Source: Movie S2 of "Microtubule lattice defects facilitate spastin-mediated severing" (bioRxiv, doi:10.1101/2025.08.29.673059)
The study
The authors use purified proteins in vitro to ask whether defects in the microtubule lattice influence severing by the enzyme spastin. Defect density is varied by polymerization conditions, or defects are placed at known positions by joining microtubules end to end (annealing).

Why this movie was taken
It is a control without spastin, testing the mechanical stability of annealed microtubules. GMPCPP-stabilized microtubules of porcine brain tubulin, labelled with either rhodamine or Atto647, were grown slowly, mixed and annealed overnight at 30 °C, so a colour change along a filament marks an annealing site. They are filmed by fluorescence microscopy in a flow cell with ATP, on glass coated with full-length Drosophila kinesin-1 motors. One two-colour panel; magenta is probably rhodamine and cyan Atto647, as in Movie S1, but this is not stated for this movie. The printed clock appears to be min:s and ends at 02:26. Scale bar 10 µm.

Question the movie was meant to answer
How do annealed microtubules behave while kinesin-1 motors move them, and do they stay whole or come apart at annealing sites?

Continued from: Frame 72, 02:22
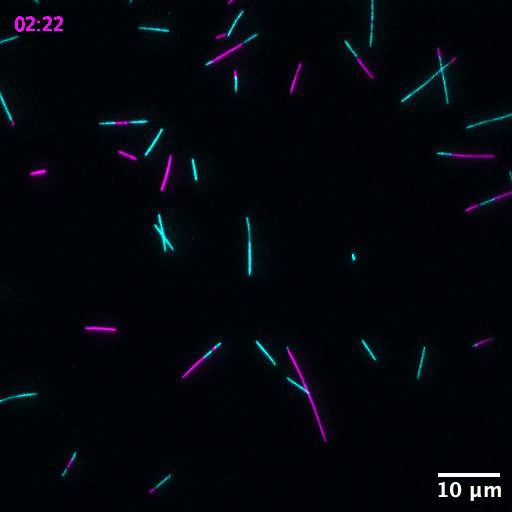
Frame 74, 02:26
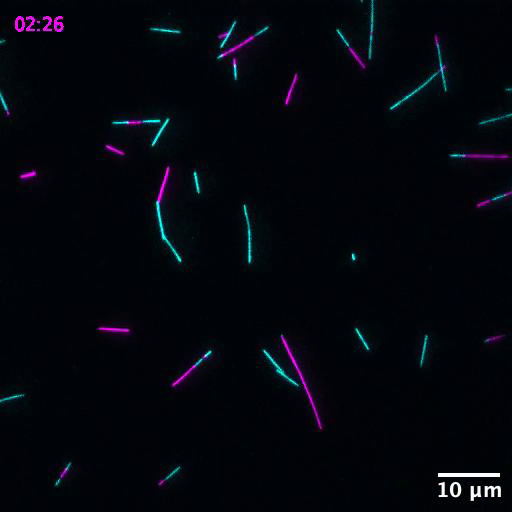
Kinesin-1 now assembles a convincing false composite. A rhodamine microtubule and an oncoming Atto647 one meet tip to tip, while a second Atto647 microtubule, just uncrossed from the first, still touches its trailing end. All three keep their lengths and glide at about 0.5 µm/s, so the bent "three-segment filament" is contact, not annealing or a failing joint.

Real joints hold. The composite recently bent at its joint stays straight, about 9 µm long. In the X, the crossing moves back to about the joint of the second composite, near its rhodamine tail, and neither filament breaks. Two Atto647 microtubules beside the long rhodamine one also begin to overlap.

Up to this point I have seen no definite failure at any joint that could be followed. Without spastin, motor-driven gliding, bending and crossing have therefore not been enough to part these joints. Loads at the joints were probably small, because the composites did not slow when crossed. Filaments leaving the field escape the test, so rare breaks cannot be excluded.

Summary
Surface-bound kinesin-1 uses ATP to drive GMPCPP-stabilized microtubules along their own axes, each in a direction set by its lattice polarity. The record runs to 03:00, and single-label and annealed microtubules alike glide at about 0.5 µm/s throughout, with motors probably steering the leading tip and the rest following. Joints were flexed and relaxed: one kinked joint straightened by 00:16, a hooked composite formed at 00:50 and came out intact by 01:04, and a joint bent roughly 30° at 02:14 was almost straight by 02:22. Joints were also crossed repeatedly, including those of the multi-segment composite (00:36, 00:42), which later passed a stuck short microtubule (01:28–01:50) without slowing, at about 10 µm and with label order intact. Contacts often imitated bent joints, branches or new annealing, but those followed to their end separated into whole microtubules, including the false composite of 02:26, apart by 02:40. Load on these joints was probably small. One crowded crossing of single-label microtubules was harder: two jammed at 00:34–00:40, and one came off the glass instead of breaking.

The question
Annealed microtubules glide as single, flexible units, and I saw no definite break at any joint I could follow over 3 min. The movie answers the question clearly for the joints that stayed in view, but only partly for annealed microtubules in general. The best evidence is the multi-segment composite at 00:36, 01:12 and 01:50, the hook at 00:50–01:04, the bend at 02:14–02:22, and a rhodamine-tipped composite crossed over its joint at about 02:50. In Movie S1, with spastin, breaks appear as gaps that persist and widen; the brief dark gaps here stay at one place on the glass while the filament passes through whole. Motor-driven gliding and bending alone were therefore not enough to part these joints. Force was not measured, some joints were hidden by neighbours, and filaments left the field, so rare breaks or small lattice defects remain possible. Three minutes is also short beside the tens of minutes of Movie S1, so slow failure is not tested. The movie says nothing about spastin.

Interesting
1. Composites move steadily as units, without stalling or buckling at joints. Annealing has probably joined lattices head to tail with matching polarity; fairly confident, although antiparallel products could have been missed. Polarity-marked segments would test this.

2. Most microtubules cross at steep angles with little deflection, yet two crossing ones jammed (00:34–00:40). Long tails of full-length kinesin may let one ride over another, with jams when several meet; moderately confident, because height was not measured. Compare tail-truncated motors and different motor densities, with interference-based height imaging.

3. The jammed microtubule swings, blurs and almost vanishes (00:38–00:50), and another of about the same 5 µm length sharpens into view already gliding (01:18). Motors may lose and recapture whole microtubules at the surface; confident about the capture, fairly so about the loss, but identity is unproven. Obstruction by a neighbour may weaken the grip. This matters because detachment could pass for lattice loss in severing assays. Counting such events with a second, deeper focal plane, at varied motor density, would test it.

